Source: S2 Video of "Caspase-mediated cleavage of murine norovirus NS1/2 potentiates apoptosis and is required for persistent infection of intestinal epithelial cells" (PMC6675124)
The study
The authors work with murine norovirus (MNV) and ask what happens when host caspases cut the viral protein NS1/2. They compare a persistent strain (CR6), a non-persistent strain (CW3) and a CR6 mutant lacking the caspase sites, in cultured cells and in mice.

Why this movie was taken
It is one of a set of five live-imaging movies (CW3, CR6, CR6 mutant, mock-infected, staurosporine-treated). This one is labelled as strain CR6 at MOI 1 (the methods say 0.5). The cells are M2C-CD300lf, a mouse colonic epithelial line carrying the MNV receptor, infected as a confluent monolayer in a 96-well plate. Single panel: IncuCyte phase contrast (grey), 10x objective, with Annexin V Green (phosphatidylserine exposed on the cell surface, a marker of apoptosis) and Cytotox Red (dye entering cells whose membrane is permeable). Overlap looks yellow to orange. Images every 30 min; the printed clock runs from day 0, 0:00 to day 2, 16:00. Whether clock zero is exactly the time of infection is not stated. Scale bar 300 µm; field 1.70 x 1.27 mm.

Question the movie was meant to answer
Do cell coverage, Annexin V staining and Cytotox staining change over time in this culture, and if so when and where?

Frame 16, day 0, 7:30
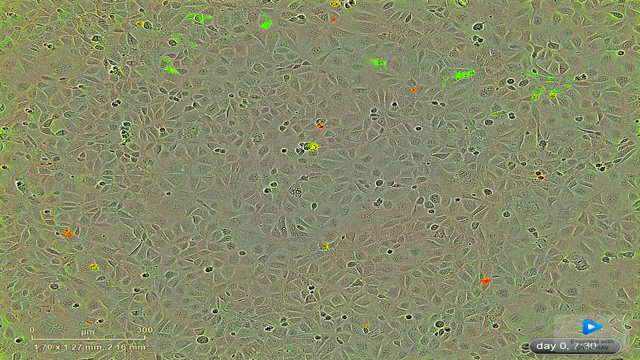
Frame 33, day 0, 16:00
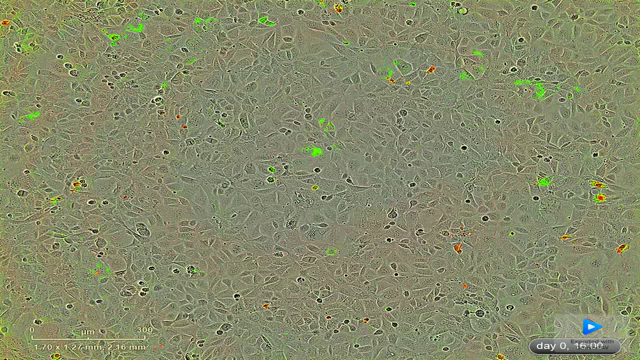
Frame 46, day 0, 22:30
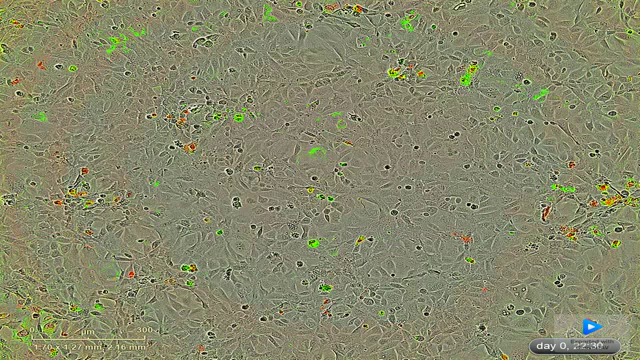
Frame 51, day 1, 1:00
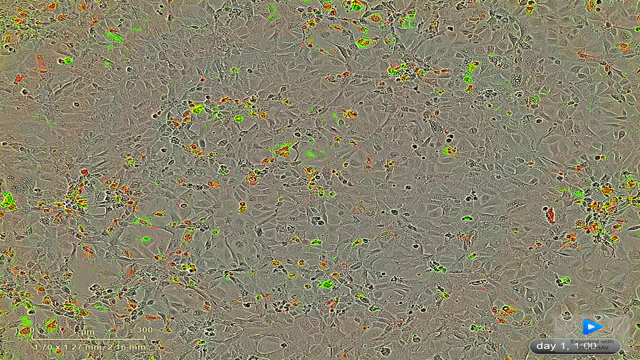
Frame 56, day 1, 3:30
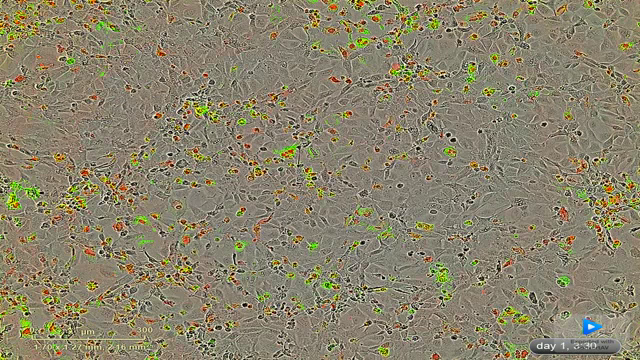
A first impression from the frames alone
Death foci form around deaths of day 0, 10:30-16:00, but mostly not around corpses present at clock zero. Seen: the left focus of day 0, 22:00 lies almost where a pair of cells became double-positive at about 14:30-16:00. The upper-right focus lies beside cells that held Cytotox at about 14:30-16:30. The right-edge focus grows around the cell that leaked at 10:30. The cluster dead at clock zero, the old top corpses and the central corpse remain isolated Annexin-only remnants at 22:30. Inference: the first infection-era deaths may mark sites from which neighbours are infected or signalled hours later, while corpse contact alone is not enough. The delay of roughly 6-10 h would be compatible with a short viral cycle, but virus is not seen. Local density and coincidence remain possible, and the central area does gain deaths from about day 1, 1:00.

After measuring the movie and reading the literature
Some death clusters start near earlier deaths
In one norovirus-infected culture, 5 of 16 sites where cells died at about 10-16 hours lay in the areas that later deteriorated most, against 1 of 24 sites with corpses present at the start, but a stricter count of dying neighbours was no higher than chance would give and other infected cultures did not reliably repeat it.

What the causal claim needs is missing: no viral marker, no block of spread, no second CR6 field. The test that could be run, counting new dying neighbours after strict cleaning, gave 1.31 times expectation (p=0.16), and only 7 of 16 clusters of index deaths gained any such neighbour, about what chance would give.

The reader proposed that death foci form around cells that died at 10:30-16:00 but mostly not around corpses present at clock zero. By eye two of three examples hold. At the right edge cells leak from 10:30 and neighbours shrink and stain from about 18:30. The left focus grows around deaths of 13:00-15:00. The old upper-right cluster fades to Annexin-only debris and stays quiet. The upper-right focus does not separate the classes: it holds a late death but also a cell surrounded by debris of a clock-zero corpse, which rounds up and dies at 20:30-22:00; a second debris-bearing site nearby dies similarly. The lower-left focus has no index death within 400 µm in the field.

Raw tracking gave twice the expected neighbours (p=0.008), but 7 of 27 index tracks were unsuitable. With those removed it was 1.73 times expectation (p=0.016), with an interval including 1; clock-zero corpses gave about 0.8, not distinguishable from 1. Phase darkening, independent of the dyes, is the best support: at f47, 5 of 16 index clusters but 1 of 24 clock-zero clusters lay in the field's top tenth (p=0.014). It is weaker at f42 and f50 (p=0.053, 0.057) and without the right edge (p=0.17 to 0.03). The test has little power below about 1.5-fold.

Repeats are inconsistent. CW3 index deaths show an excess before filtering (p=0.011) but not after (1.07 times), and its clock-zero corpses rank higher. CR6Δcasp shows late darkening but no excess of Cytotox-positive neighbours. Mock has too few deaths.

The likely biology is ordinary plaque-like spread, with clock-zero corpses dead for reasons other than virus; that is inference. Neighbours infected together but dying at different times would look the same, and the excess at 100-200 µm fits that. The source paper already shows CR6 antigen-positive cells rising, patchy monolayer loss and delay by a caspase inhibitor, and discusses spread through dying neighbours. Only the per-death spatial comparison is added, for one field. The pattern is partly confirmed and the cause cannot be told.

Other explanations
(a) Shared first-round infection or regional heterogeneity, about 35%: neighbours infected together, or a susceptible patch, dying at different times. For: index excess also at 100-200 µm (1.38-1.43x) and depletion at 200-300 µm (about 0.65x); clock-zero sites low at 100-200 µm too (0.70x), a regional pattern; dark-body density before the response already higher at index sites (0.070 vs field 0.036, partly the index corpses themselves); a focus without an index death. Against: only 5-10% antigen-positive at 14 h. The 6-10 h lag does not separate the two.
(b) Chance and example selection, about 10% as the whole explanation: 3 examples out of about 10 darkening maxima; strict test p=0.16; several frames and radii tried without correction.
(c) Corpse-to-neighbour signalling without virus, about 5%: no large mock foci by eye, but mock has too few deaths to test.
(d) Efferocytosis as a trigger: debris-bearing cells die in 2 places, but the 18 Annexin-only sites show 0.39 vs 0.20 within 50 µm (p=0.11), none at 100 µm, and less darkening than shifted positions. Probably coincidence; uptake itself is inferred from the label.
(e) Tracking artefact: re-detections inflated the raw result; partly removed.

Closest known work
Nearest opened: PMC6675124, the source paper: same cells, virus and movie; reports CR6-specific spread, patchy loss and proposes death-enabled epithelial spread. Left as new: only the position-by-position comparison of clock-zero corpses with 10-16 h deaths, which is weak. PMC12212872 (opened by keyword): MNV NS3-K40R causes earlier death and egress; BV2 and RAW264.7 cells, no neighbour analysis in passages read. PMC2753316 (opened by keyword): live imaging of caspase activation in MNV-infected RAW 264.7 cells; notes apoptotic bodies as a general route to neighbours; no foci in passages read. Search openings only, not opened: PMC8310316 (live DNA-dye plaque imaging, described as clonal cytopathic lesions), PMC4587671 (Plaque2.0), PMC11598947 (poliovirus donor-to-recipient spread), PMC10837083 (epithelial engulfment of Salmonella-infected neighbours).

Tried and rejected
Raw tracked deaths (p=0.008) rejected as stated: 7 of 27 index tracks not clean new deaths. First colour maps printed nothing, redone. Windows past f48 not used as main: f35-50 and f35-56 raw index p=0.026 and 0.035 at 100 µm, but death becomes field-wide and tint shifts. Deaths at f6-19 as index: 0.93 vs 1.28, no excess. Clock-zero corpses as a protected zone: unsupported within 100 µm, though darkening there is below shifted positions. Efferocytosis as a general trigger: no significant excess at 18 sites. CW3 and CR6Δcasp as replicates: inconsistent. Not run: formal test of 7/16 against chance, correction for multiple frames, Knox space-time test, staurosporine analysis.

